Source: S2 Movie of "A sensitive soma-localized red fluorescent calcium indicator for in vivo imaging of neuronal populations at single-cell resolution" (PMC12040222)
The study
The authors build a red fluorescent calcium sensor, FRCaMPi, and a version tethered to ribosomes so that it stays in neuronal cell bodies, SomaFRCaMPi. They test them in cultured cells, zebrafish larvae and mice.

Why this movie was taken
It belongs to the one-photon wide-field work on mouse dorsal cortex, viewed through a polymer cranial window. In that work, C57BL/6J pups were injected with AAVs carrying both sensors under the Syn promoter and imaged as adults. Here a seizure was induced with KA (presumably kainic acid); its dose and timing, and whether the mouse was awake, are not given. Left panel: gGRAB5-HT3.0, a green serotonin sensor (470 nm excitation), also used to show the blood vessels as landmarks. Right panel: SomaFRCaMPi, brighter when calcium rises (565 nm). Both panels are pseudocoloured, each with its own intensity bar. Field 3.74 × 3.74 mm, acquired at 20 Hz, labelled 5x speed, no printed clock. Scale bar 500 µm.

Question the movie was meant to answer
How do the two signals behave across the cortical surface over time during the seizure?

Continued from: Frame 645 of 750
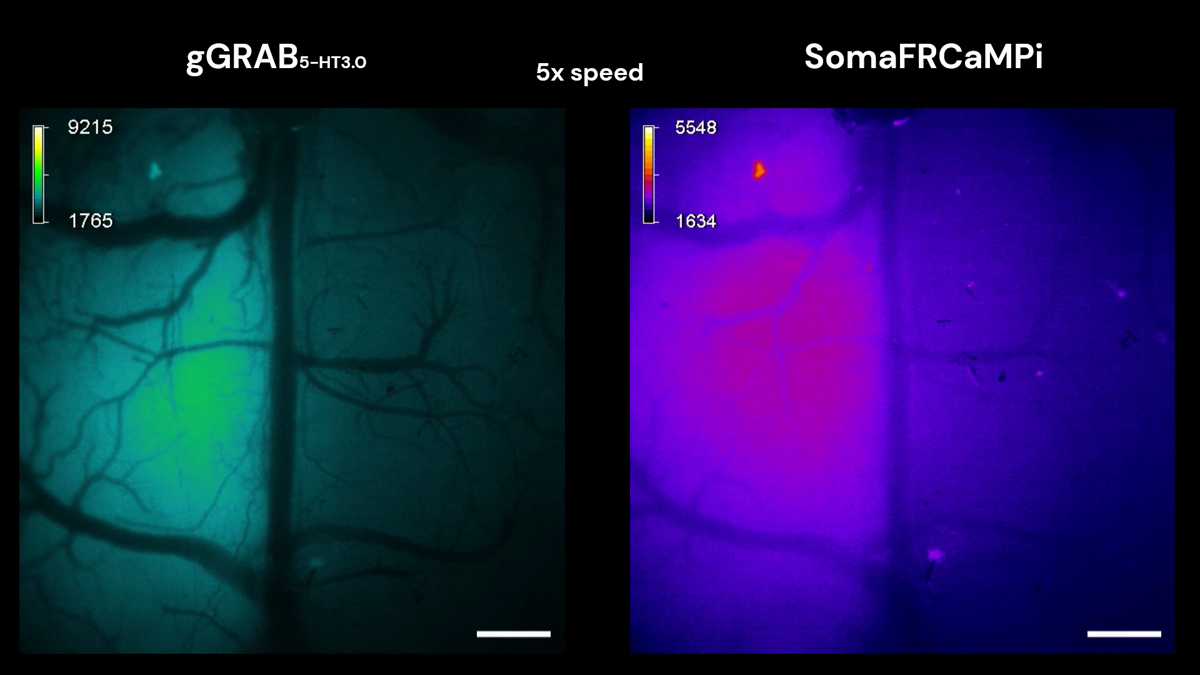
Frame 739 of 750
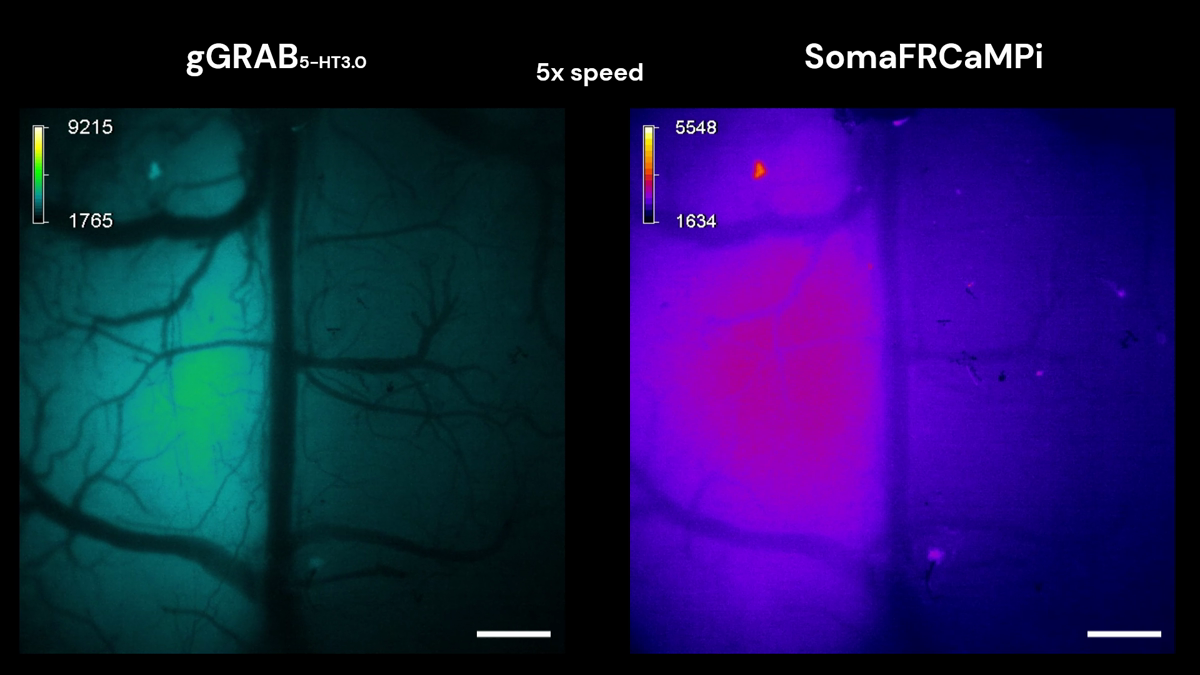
Neurons around the branching vein and beyond the first large vein keep discharging together in irregular bouts. SomaFRCaMPi peaks in both regions at frames 651, 655, 671, 677, 683, 701, 715 and 725, among others, each fading within a few frames, and the patch is fairly quiet again by 739. On the assumed timing most bouts are one to four seconds apart. The shared rises and falls again fit one coupled network, so epileptiform firing has returned after the earlier trough.

Medial cortex past the transverse vessel, toward the second large vein, joins some bouts weakly and also shows small fluctuations of its own, including one at frame 739, on a slowly rising baseline. This is tissue the wave crossed, so its neurons may be regaining spontaneous activity as silencing lifts. The changes are small and smooth, and recovering blood flow could contribute. No sharp front forms, so there is no sign of a second wave.

gGRAB5-HT3.0 keeps fading slowly within the wave's footprint and does not follow the discharges, so its signal still long outlasts the calcium wave.

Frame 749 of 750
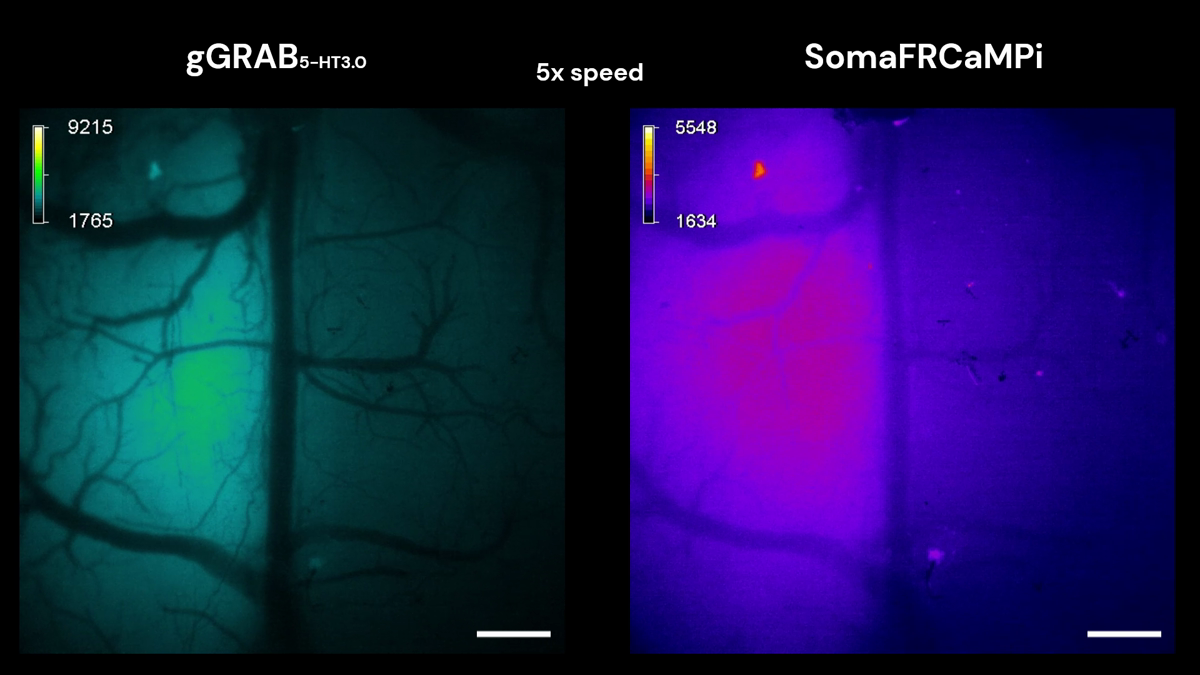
Neurons around the branching vein and beyond the first large vein discharge together once more, so the epileptiform network is still active as the movie ends. SomaFRCaMPi sinks to frame 744, rises in both regions by 747, strongest between the two veins, and has mostly fallen back by 749. On the assumed timing the burst lasts about a second or less. With no front resolved, it fits fast synaptic recruitment that is quickly cut short, probably by inhibition or afterhyperpolarization.

The medial rise I noted at frame 739 also fades by 744, so it was a passing fluctuation and weak evidence for lasting recovery. Medial cortex past the transverse vessel joins this burst only slightly, and the tissue near the second large vein hardly at all.

gGRAB5-HT3.0 does not respond and still marks the wave's footprint. In this movie, then, calcium shows the slow wave, the fast bursts and one sustained plateau, while the lasting serotonin signal follows only the wave. Its brief rises in both hemispheres came with brain movement and remain ambiguous.

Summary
Neurons in mouse dorsal cortex fired in fast synchronous bouts and also took part in one slow wave, probably a spreading depolarization. No clock is printed; assuming 20 to 30 frames per second at 5x, the movie covers about 2 to 3 minutes. SomaFRCaMPi rose first beyond the first large vein, from about frame 20, and the wave then travelled along the sagittal sinus and laterally. It passed beneath both large veins and reached the field edge near frame 421, covering about 3.5 mm at roughly 2 to 3 mm per minute. Each place stayed active for about 25 to 40 seconds and recovered in the order of recruitment, probably as ion pumps restored gradients. gGRAB5-HT3.0 followed the same path about 20 frames (3 to 6 seconds) later and stayed raised to the end. A lateral patch, which the strong front never entered, discharged dozens of times, together with cortex beyond the first large vein. From about frame 515 to 585 its activity became sustained, with the opposite hemisphere rising too, then fell to a trough before bursts resumed near 629.

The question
Calcium behaved in three ways: a slow wave through medial cortex of one hemisphere, fast bursts around the branching vein and beyond the first large vein, and one sustained plateau. The lasting serotonin signal followed only the wave, trailing its edge by about 0.15 to 0.3 mm wherever the wave went, and long outlasted calcium. Frames 79, 159, 211, 251 and 397 show the order, 593 the persistence, and 631 to 633 a burst without serotonin. Brief gGRAB5-HT3.0 rises in both hemispheres near frames 291 and 527 came with brain movement and were largest over the sinus, so they cannot be read simply as release. The movie answers the descriptive question clearly for the strongly labelled hemisphere, but only partly overall: the other is weakly labelled, haemodynamics are uncorrected, and one animal without a baseline cannot establish cause.

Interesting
1. The slow wave may be spreading depolarization within a seizure, passing around a patch that keeps bursting. Systemic kainic acid seizures can end in spreading depolarization, which suppresses seizures, yet many such waves fail to enter the seizure core [PMC8044138]. I am fairly confident of the wave from its speed and front, but less so of why the patch was spared. DC-potential and extracellular potassium recordings at both sites would decide.

2. Serotonin trails calcium by a similar delay along the whole path and then clears slowly. Depolarized terminals probably release it as the wave passes. Confidence is moderate, because green fluorescence in mouse cortex is sensitive to blood absorption, even for an inert marker [PMC12119086]. A serotonin-insensitive sensor mutant, reflectance correction and reuptake block would test this.

3. The sustained, bilateral activity from about frame 515, its end and the trough after it resemble a seizure discharge with suppression, but the brain was moving throughout. Confidence is low. Simultaneous electrical recording and video of the animal would separate seizure from arousal.

